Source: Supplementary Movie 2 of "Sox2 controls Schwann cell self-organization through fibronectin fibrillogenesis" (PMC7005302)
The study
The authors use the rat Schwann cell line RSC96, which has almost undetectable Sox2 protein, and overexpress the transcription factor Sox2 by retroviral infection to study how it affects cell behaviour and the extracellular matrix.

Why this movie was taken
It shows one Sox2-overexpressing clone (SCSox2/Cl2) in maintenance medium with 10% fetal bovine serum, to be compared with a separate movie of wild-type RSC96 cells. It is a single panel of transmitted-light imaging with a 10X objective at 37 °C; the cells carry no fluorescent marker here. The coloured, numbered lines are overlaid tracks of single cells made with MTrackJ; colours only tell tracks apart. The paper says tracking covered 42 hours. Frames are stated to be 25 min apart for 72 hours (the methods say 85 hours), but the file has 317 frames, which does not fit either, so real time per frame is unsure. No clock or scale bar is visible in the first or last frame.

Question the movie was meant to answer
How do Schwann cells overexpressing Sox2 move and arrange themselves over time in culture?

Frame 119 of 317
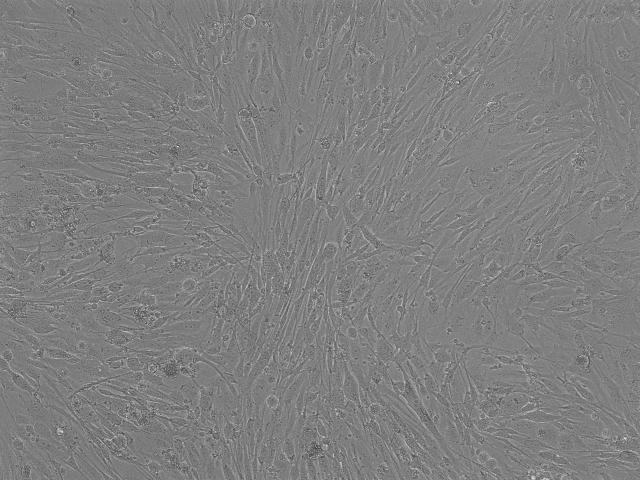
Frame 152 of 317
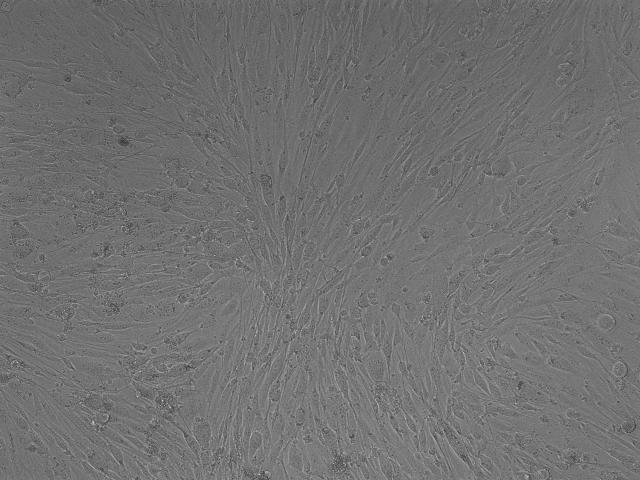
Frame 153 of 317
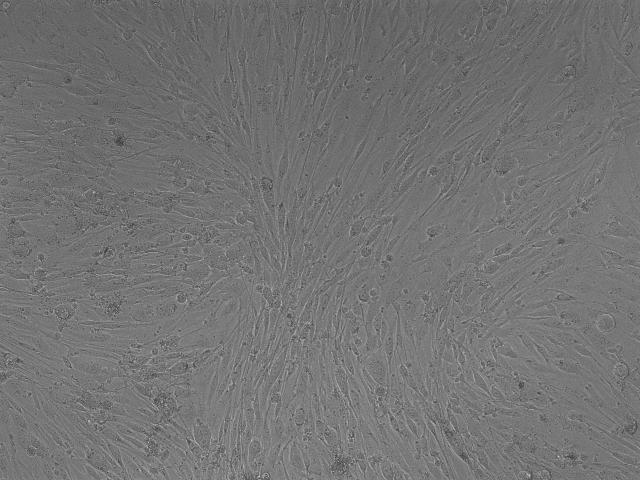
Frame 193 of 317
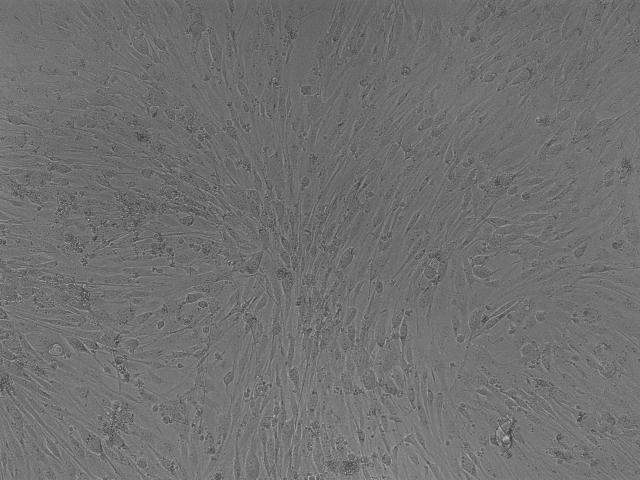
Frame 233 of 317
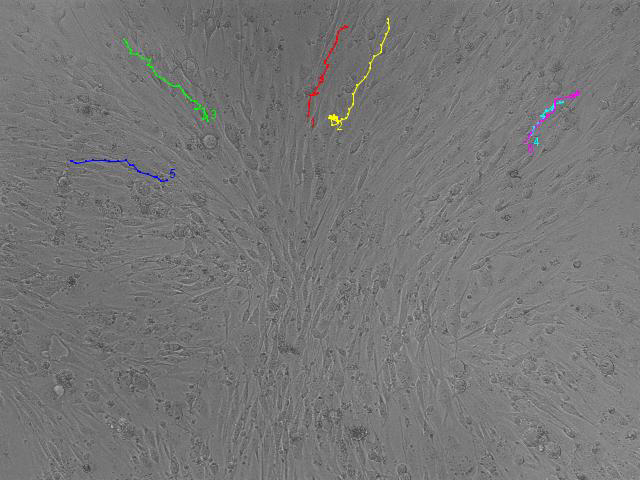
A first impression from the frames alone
The pattern outlasts the cells passing through it, as if the culture has a spatial memory. Seen: the fan-waist-fan layout stays recognisable from about frame 119 to the end while tracked cells cross large parts of it, and the alignment score stays near 0.35 after frame 152. Inference: cells may repeatedly read a stored cue, such as aligned fibronectin, or resident neighbours may pass the axis to newcomers. Other spindle-cell layers often keep coarsening as defects meet, so an early plateau could mean pinning. Crowding could also arrest it.

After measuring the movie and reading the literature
Schwann cell layout outlasts the cells crossing it
In two movies of crowded Sox2-rich Schwann cells the map of cell directions stays nearly fixed while many cells move through it along those directions, but nothing here tests whether the map is held by deposited matrix or simply by the neighbouring cells.

What stores the pattern is untested here. The movie shows no fibronectin, and the nearest test in the paper came out against a passive imprint: Sox2-layer matrix kept its fibronectin anisotropy after the cells were removed, yet fibronectin-knockout cells seeded on it did not align. The reseeding that would decide, with fibronectin-competent cells, was not found in the paper.

The pattern itself is real. The culture forms an upper fan, a vertical waist and a lower fan. With the coloured tracks masked, 3900 of 4800 map blocks keep their axis within 30 degrees from frame 152 to 317, and none of 299 displaced copies matches as well. From frame 119 the similarity is 0.64. Frames are not repeated and drift is small. Image texture is lost within a few frames, orientation is not.

Cells do move through it. Six of six hand-tracked cells follow the axis each place held at least 39 frames before tracking began, more than the axis they started with, though narrowly in two, and two travel as a pair. At the waist, 549 automatically tracked movers agree with a still earlier map at 0.71-0.76. All three remaining defects drift far more slowly than the tracked cells. The axis is kept; the direction of travel along it is not.

Several measurements limit the claim. Over half of waist seeds could not be followed, 16-24% of the rest barely moved in 15 frames, and 35-45% of late 40-frame tracks moved little, so complete turnover is not shown. Order levels off at frames 81-101, not 152, and cells slow as the layer fills.

The other long Sox2 movie, without serum fibronectin, repeats the persistence (3619 of 4800 blocks), but its movers fit their current axis better (0.84) than the old one (0.65), and 42% hardly move. Wild-type in serum and knockout cells keep no map; wild-type without serum keeps a weak trace. None of them ever orders, so they cannot isolate memory.

Relay between aligned neighbours and self-made matrix both fit, probably together; that is inference. The paper shows directed paths, fibronectin-actin alignment and loss in the knockout, but I found no map lifetime or defects; Supplementary Fig 7 images could not be opened. Stationary defects with motile cells are known in myoblasts, matrix memory in a fibroblast model, and recovery of an imprinted map in reseeded myoblasts. What is new is the measurement in one Sox2 Schwann clone.

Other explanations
1. Neighbour relay, no stored cue (about 0.33). For: confluence means each newcomer is flanked by aligned cells; mean flow runs along the axis (<cos2d> 0.79-0.84 after frame 152), so it hardly distorts the map; movers fit the current axis best in KSR; FnKO cells failed to read the matrix. Against: nothing in this movie excludes it; slow +1/2 defects would need friction or balance.
2. Matrix memory readable by any cell (about 0.07). For: reseeded myoblasts and fibroblasts follow old matrix. Against: FnKO reseeding failed here.
3. Crowding or long-term residents as main cause (about 0.08). For: speed falls 1.78 to 1.03 px/frame; 35-45% of late verified tracks move little. Against: tracked cells cross hundreds of pixels.
4. Static background, overlay or repeated frames (about 0.02). Against: checks.
5. Far-field constraint from outside the view: untestable in one field.

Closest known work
Nearest: PMC10019763 (passages opened), C2C12 and RPE1 sheets: stationary +1/2 defects while cells move along the orientation lines, ECM-dependent, with a 'history-dependent freeze' suggested. Same phenomenon; differs in cell type and in forming crisscross bilayers. 
PMC13594122 (passages opened): ECM stabilises myoblast defects, and reseeded cells recover the imprinted map; the decisive test done there, with the opposite outcome to this paper's FnKO reseeding. 
PMC6816557 (passages opened): fibroblast model in which matrix is a temporal 'memory', plus a reseeding test of persistence. 
PMC7005302: source, opened. PMC10878985: abstract only. 
Left as new: the measured map lifetime, stationary defects and axis-following in Sox2 Schwann cells, in two movies.

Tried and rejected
Drift, repeats, overlay and debris as causes. Kept direction lanes: signed mean flow of frames 41-119 does not match the last window (-0.09, -0.23), so the axis is kept but not the direction along it. wt and FnKO movies as memory controls: they never order. Long-term residents as the sole cause: rejected for tracked cells, not excluded for unverified ones. Real-time rates not given; frame timing is inconsistent.

